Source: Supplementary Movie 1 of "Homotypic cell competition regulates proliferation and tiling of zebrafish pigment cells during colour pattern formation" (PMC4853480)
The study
The authors follow labelled pigment cells (xanthophores, melanophores, iridophores) in the skin of living zebrafish, in normal fish and in mutants lacking one cell type, to ask how cells of the same type affect one another.

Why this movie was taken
It shows xanthophores (yellow pigment cells) in their normal wild-type surroundings, as the reference for movies of xanthophores transplanted into wild-type or xanthophore-deficient pfeffer hosts. The fish carries Tg(pax7:GFP), which labels xanthophores; the paper says this line also labels muscle and muscle progenitors, and that xanthophores are recognised by shape and position in the skin. No treatment or transplantation is described. Single panel, confocal; the caption calls the signal green, but the frames are greyscale (bright = GFP). One scan every 10 min, 81 frames, printed clock 48:00 to 61:20 hours post fertilization (hpf). The first frame has a scale bar; its length is not given for the movie (related figure panels use 100 µm). Body orientation is not stated.

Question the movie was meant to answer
How do xanthophores in a wild-type embryo behave over this period, in number, position, shape and relation to their neighbours?

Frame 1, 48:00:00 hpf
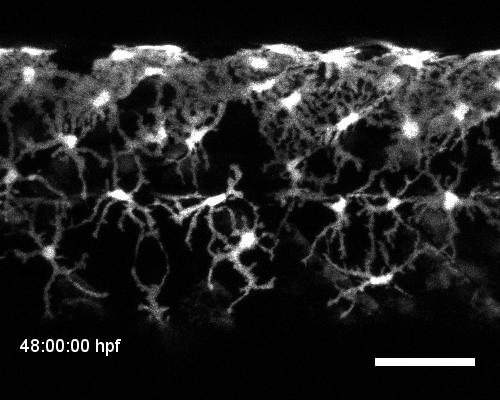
These are xanthophores, neural-crest-derived pigment cells that in zebrafish embryos travel beneath the epidermis and settle over the flank. GFP from the pax7 transgene fills them, so bright spots mark the thick cell bodies and dimmer signal marks thin extensions. The movie asks how such cells, among a normal complement of their own kind, share the skin: whether they divide, move, retract from one another or spread until they meet.

At 48 hpf the cover is uneven. Along one body margin, probably dorsal, bodies sit close together and their thin processes merge into a perforated, lacy sheet in which cell borders are hard to trace. Farther down the flank xanthophores are sparser and stellate, with long branched arms that reach toward or touch neighbours, leaving large unlabelled gaps. Several lie along a faint straight line, probably the horizontal myoseptum. In other embryos xanthoblasts migrate from dorsal to ventral at about 24 to 30 hpf, and a denser dorsal population is already set by 30 hpf [PMC10997200], so this gradient is more likely an established pattern than a migration still under way. The gaps may be unoccupied skin or places where unlabelled melanophores lie or block light. Diffuse dim patches beneath may be pax7-expressing muscle cells or progenitors.

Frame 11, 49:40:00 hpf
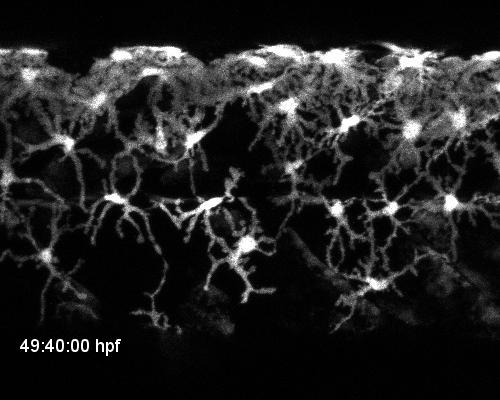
The xanthophores are remodelling their arms while their cell bodies hold their places: over 100 minutes none visibly divides, dies or moves to a new position relative to its neighbours, so the large ventral gaps stay open. One cell on the presumed myoseptum loses one of the two long arms that formed a loop below it within about 20 minutes, while the other persists as a thin strand ending in a branched tip. The ventral cell beneath the trio of myoseptal cells keeps its long arms toward them, but the contacting twigs rearrange and a fine side process withdraws. Such turnover probably reflects actin-driven extension and retraction sampling nearby skin and neighbours, although these frames do not show that contact triggers withdrawal.

Dorsally, part of the lacy sheet opens into separate radiating branches, suggesting that this cover is also changeable; a small focus shift could contribute. So far, the cells show local exploration without net spreading into the gaps.

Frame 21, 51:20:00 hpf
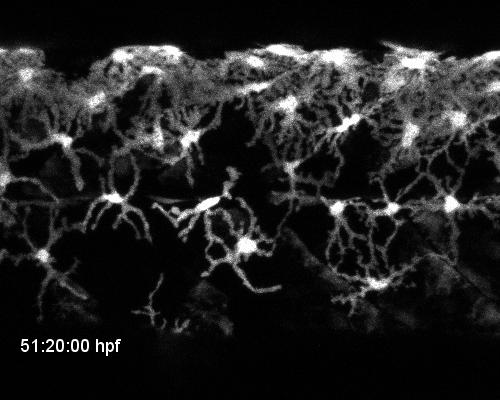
The xanthophores are pruning long arms faster than they replace them, while their bodies stay put and the large ventral gaps remain open. The thin strand from the myoseptal cell thins and parts between 50:00 and 50:10. Both broken ends draw back within about 20 minutes, then the far piece with its branched tip stays in place for about an hour. This suggests that tension or thinning broke the middle and that the tip is held to the skin. A second thin process appears beside the tip, lengthens until about 50:40 and shortens again by 51:20. It has no labelled body in view, so a xanthophore whose body lies outside the imaged plane may have arms here. The far piece is therefore either a severed fragment, an arm of that unseen cell, or still tethered by a thread too fine to detect.

Between 51:00 and 51:20, two dorsal xanthophores pull arms back from the myoseptal line, leaving blunter, thicker ends as cytoplasm probably flows back. Withdrawal near neighbours is compatible with contact repulsion, but the ventral cells also prune branches facing open skin, so contact cannot explain all of it. Other arms still bridge neighbours, including those linking the myoseptal trio to the cell below.

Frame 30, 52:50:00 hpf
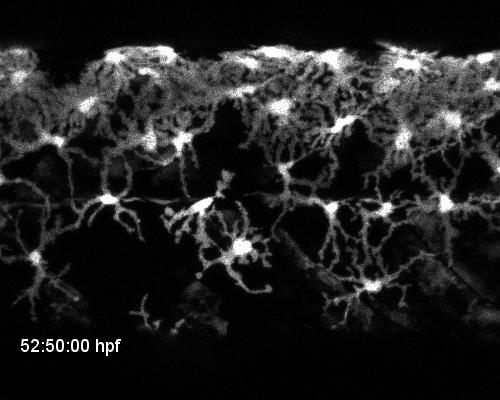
The xanthophores on the dorsal side have switched from withdrawal to regrowth, and none divides. The two dorsal cells whose arms pulled back now extend them ventrally as long, thinner processes, reaching the myoseptal line by 52:40 to 52:50; one ends close to an arm of a myoseptal cell. The earlier pruning was therefore a phase of reversible probing, not lasting exclusion, though later repulsion remains possible. Dorsally, a large gap in the lacy sheet partly fills with fine processes, so cover grows there by arm branching without new cells. Most bodies hold their places, but one elongated body at the edge of another gap in the sheet starts to slide along the body axis, away from its nearest neighbour, by a fraction of its own length.

Pruning continues elsewhere: the elongated myoseptal cell pulls in its longest arm, leaving knobbed ends, while the cell below the trio puts out new ventral twigs. The detached ventral strand shortens toward its branched tip, mostly after 51:50. This supports a firm hold at the tip, but with a second process still beside it, it cannot distinguish a severed fragment from an arm of a cell outside the imaged plane.

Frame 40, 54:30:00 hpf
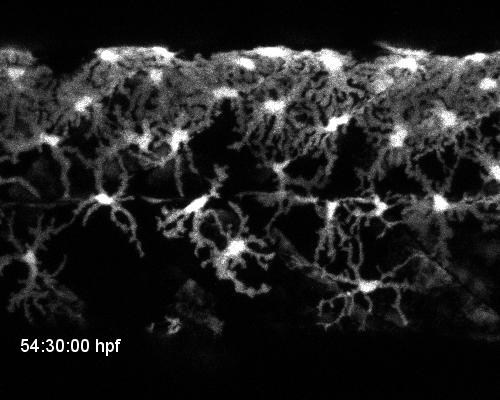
The xanthophores are loosening links between neighbours while some push arms into open ventral skin; no body divides. Beneath the trio of myoseptal cells, the bridging network comes apart mainly between 53:20 and 54:10. The middle cell is left with a short free ventral arm, its neighbour with a comb of shorter branches, and the ventral cell with fewer upward arms. That ventral cell meanwhile lengthens twigs away from the trio, and the far-left ventral cell builds a denser ventral fan.

This asymmetry fits repulsion between xanthophores better than earlier pruning did, but it is not uniform: the isolated central cell thickens and shortens its longest arm despite facing open skin. Probably actin and cytoplasm are being redistributed among competing arms.

Dorsally, branching narrows a gap in the sheet, and the elongated body at its edge keeps sliding away from its neighbour, mostly after 53:30, becoming shorter and stouter. Ventrally, the detached strand and the second process beside it have both shrunk to compact remnants, the larger of them left by the second process. Loss of a severed fragment and withdrawal of arms belonging to a cell outside the imaged plane both fit.

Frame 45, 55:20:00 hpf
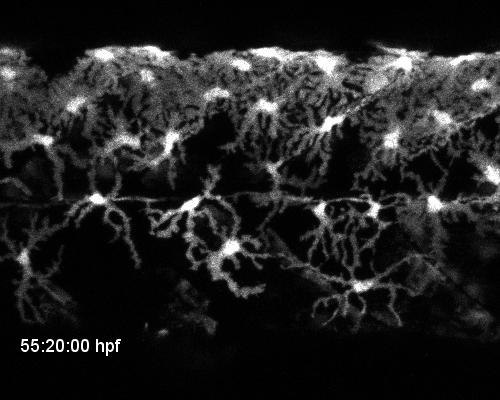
The xanthophores below the myoseptum are rebuilding links between neighbours by moving arms rather than bodies; none visibly divides. The elongated myoseptal cell extends a short process along the line until, by about 55:00 to 55:10, it meets the upward arm of the central cell below, and the two remain joined as a continuous arch at 55:20. Beneath the trio, branches lengthen and again bridge to the ventral cell, while the central cell sends a fine twig toward that cell's long side arm.

This weakens my earlier reading that the loosening favoured repulsion: these contacts break and re-form, and the arch shows no recoil within 10 to 20 minutes. Slower repulsion remains possible. Meanwhile a dorsal cell shortens its ventral arm above the myoseptal line with no visible labelled partner at its tip, so some withdrawal is probably intrinsic or prompted by unlabelled cells. Its neighbour in the dorsal row turns its upright body sideways and moves it about one body width along an arm it already had, away from that cell, so bodies can follow established arms.

The compact ventral remnants dwindle to faint specks, fitting loss of a fragment or withdrawal of arms, though they may be leaving focus.

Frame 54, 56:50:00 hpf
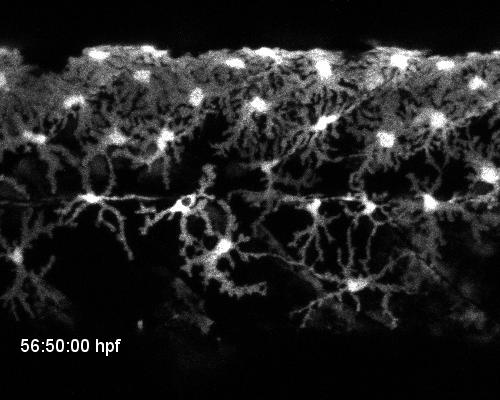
The xanthophores keep trading links while a deeper cell divides beneath them. Between the middle and third trio cells, along a dark oblique line that is probably a myotome boundary, a dim armless cell brightens into a compact oval at 56:20, is two round bodies at 56:30 and fades by 56:40. It is probably a pax7-expressing muscle progenitor; in this reporter such cells are known to divide at the myosepta [PMC4548158] and to round up as they do [PMC5667637].

Among the xanthophores, the elongated dorsal cell beside the gap draws its body into a compact, round one and moves it farther along the body axis from its neighbour, mostly before 56:10. It probably recentres its cytoplasm, and does not divide.

The arch between the elongated myoseptal cell and the central cell holds past 56:20 and has parted by 56:40, so contact lasted over an hour. A fine thread joins the elongated cell to a dorsal sheet arm around 55:50 and is lost by 56:50. The middle trio cell loses its bridges to the ventral cell, while the central cell completes a thin link to that cell's side arm. Contacts therefore look temporary, and slow repulsion remains possible but unproven.

The elongated cell also acquires a round unlabelled space from about 56:00, either a vacuole or a gap enclosed by its own processes.

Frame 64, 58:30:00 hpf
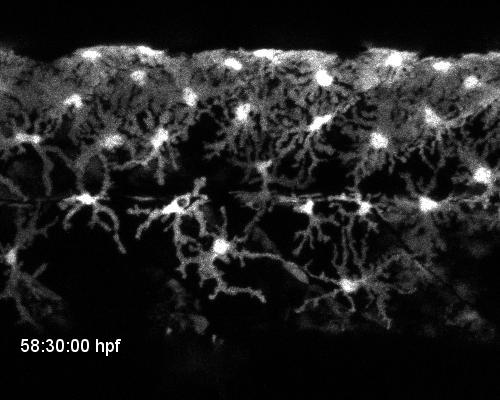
The xanthophores still keep their number and large ventral gaps, but a dorsal cell bordering the gap in the lacy sheet shifts its body into that gap, ventrally and relative to its neighbours. Most of the shift comes after 57:20, with its branches already extended ahead, so the body probably follows anchored arms.

The dividing cells are again in the layer beneath. Below the ventral xanthophore a dim cell rounds up at 57:30 and is two bodies at 57:40, probably a second pax7-expressing muscle progenitor. By 58:30 another compact oval brightens under the central cell's side link; it lies along a dim oblique band already present there and is more likely a deeper cell than a swelling of the link.

Contacts below the myoseptum last for different times. The central cell's arch to the elongated cell is closed again through about 58:10, then opens by 58:30 as its upward arm shortens, and a fine thread to the dorsal sheet reappears around 57:50 and is lost. Yet the long side link to the ventral cell persists throughout. Contact alone therefore does not force prompt withdrawal.

The leftmost myoseptal cell loses continuity along its arm toward the elongated cell between 57:30 and 57:50, leaving a thin separate strand, possibly severed or partly out of focus. The elongated cell's unlabelled space persists, still unexplained.

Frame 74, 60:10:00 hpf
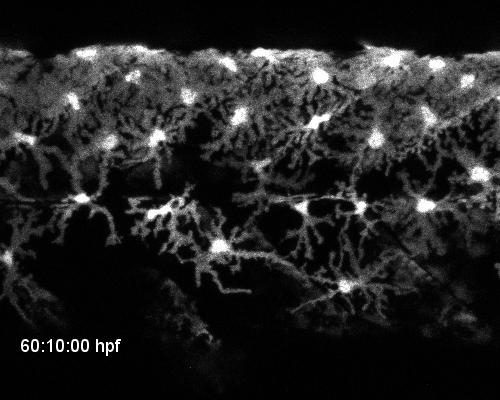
The elongated myoseptal xanthophore now moves its body as well as its arms. It shifts along the myoseptum toward its leftmost neighbour by about a body width, mainly between 59:00 and 60:00, while other bodies on the line barely move. Branches already extended that way, so actomyosin pulling cytoplasm toward anchored arms is a plausible cause. Its unlabelled space lags behind as the bright body advances, which favours a gap enclosed by processes over a vacuole within the body. The separate strand on that side appears joined to this cell's branches by 59:40, so it may be the elongated cell's own process, rather than a severed arm of its neighbour.

The oval beneath the central cell's side link becomes two round bodies at 58:50 and fades by 59:00. This is the third probable division of a pax7-expressing muscle progenitor in about two and a half hours.

Advancing toward a neighbour does not suggest simple repulsion. The elongated and central cells also add short branches where their arms meet, and the link to the ventral cell persists and looks thicker after the deeper cell has faded. The central cell's arm into open ventral skin instead thins and shortens. Arm turnover thus again favours connections here over filling gaps, and no xanthophore visibly divides.

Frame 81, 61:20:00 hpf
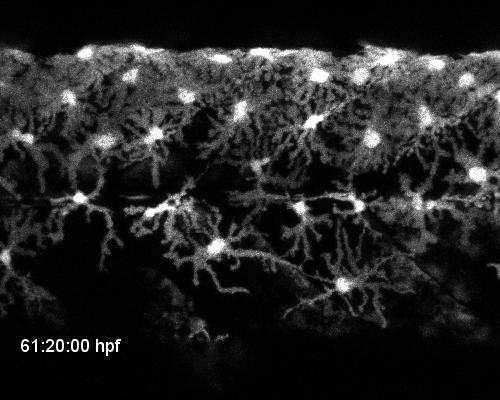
The third trio xanthophore divides. From 60:40 to 61:00 its bright body shrinks while the bases of its arms brighten, probably because GFP concentrated in the nucleus spreads into the cytoplasm at mitosis. A sharp cleft has cut the body in two by 61:10, and at 61:20 two smaller bodies sit side by side, sharing the old arms between them. The cell never fully rounds up; xanthophores in the pfeffer-host movie of this study also keep their arms, brighten them and split within one 10-minute interval. Recording ends before the daughters move apart. Near the dorsal margin another body becomes distinct by 61:20, where a dim patch had long been visible, so it is probably not a new cell.

Elsewhere arms keep exploring. The leftmost myoseptal cell lengthens a branched arm into open ventral skin, qualifying my view that turnover favours connections over filling gaps. The elongated cell again gains a very fine thread toward the dorsal sheet, continuous by 61:00, while the separate strand is again isolated from 60:20, so its ownership is unresolved. The ventral cell's upward arms lengthen, and the central cell's side link still holds.

Over 13 hours, these xanthophores mostly remodel arms around slowly shifting bodies. Contacts form, persist or break, without showing a consistent repulsive response, and large ventral gaps remain.

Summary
Xanthophores cover skin by extending branched arms from compact cell bodies, and here they rework the arms far more than they move the bodies. At 48:00 their dorsal cover was a perforated sheet, with stellate cells along and below the presumed myoseptum. Long arms were pruned until about 51:20, and one left a ventral strand that parted near 50:00 and dwindled by 55:20. A second process came and went beside it, so fragment or unseen neighbour stays open. From 51:20 to 52:50 dorsal arms regrew, so the pruning was reversible. Links below the trio broke around 53:20-54:10 and partly returned by 55:20.

Some bodies did move. One elongated dorsal body slid away from its neighbour from about 51:30 and was compact by 56:10; a second dorsal body shifted at 54:30-55:20, a third moved into the gap after 57:20, and the elongated myoseptal cell advanced around 59:00-60:00. Dorsal arms narrowed the gaps in the sheet, while large ventral gaps persisted. One xanthophore divided at about 61:10. Beneath the xanthophores, three dimmer cells rounded up and split between 56:20 and 58:50, probably pax7-expressing muscle progenitors. Actomyosin and adhesion probably drive the arm and body changes, but neither was labelled.

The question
The movie answers partly. It clearly shows arm turnover, mostly stable body order and a dorsal sheet that fills in while ventral skin stays sparse (48:00 versus 61:20). Neighbour relations are variable: the central cell's arch lasted from about 55:10 beyond 56:20, closed again and opened by 58:30, while its side link to the ventral cell, near completion at 55:20, remained at 58:30 and 61:20. Contact therefore does not force prompt withdrawal, though slower or selective repulsion is possible. Number stayed nearly constant: among about twenty xanthophores that can be followed, one division was seen, at the very end, although cells cross the frame edges and the crowded dorsal margin cannot be counted. In the companion movie of xanthophores in a pfeffer host, at least three divisions occur from four starting cells over the same hours. That contrast fits restraint of division by neighbours, but this movie alone cannot show the cause.

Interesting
First, contact lifetimes differ, even on one cell: the arch opened while the side link persisted and looked thicker. Some contacts may be stabilised by adhesion. I am confident of the difference, but not that membranes touch. Membrane labels in two colours, high-resolution imaging and laser cutting of links would test this.

Second, a xanthophore divided without giving up its arms or its contacts: its body dimmed, its arms brightened and a cleft appeared within 10 minutes. Division is therefore possible even with close neighbours, and keeping the arms may preserve cover meanwhile. I am confident of the division, less so of what permits it. A nuclear label, longer recording and local removal of neighbours would test whether contact sets the rate.

Third, dorsal branches narrowed a gap while open ventral skin was largely left unfilled. In other embryos the dorsal-rich pattern is set by 30 hpf, and ventral entry needs Csf1a, while Csf1b supports dorsal numbers [PMC10997200]; such local cues, or unlabelled melanophores, may limit spreading here. The pattern is clear; the cause is a guess. Melanophore co-imaging, melanophore-deficient fish, local Csf1 supply and xanthophore ablation would separate these possibilities.

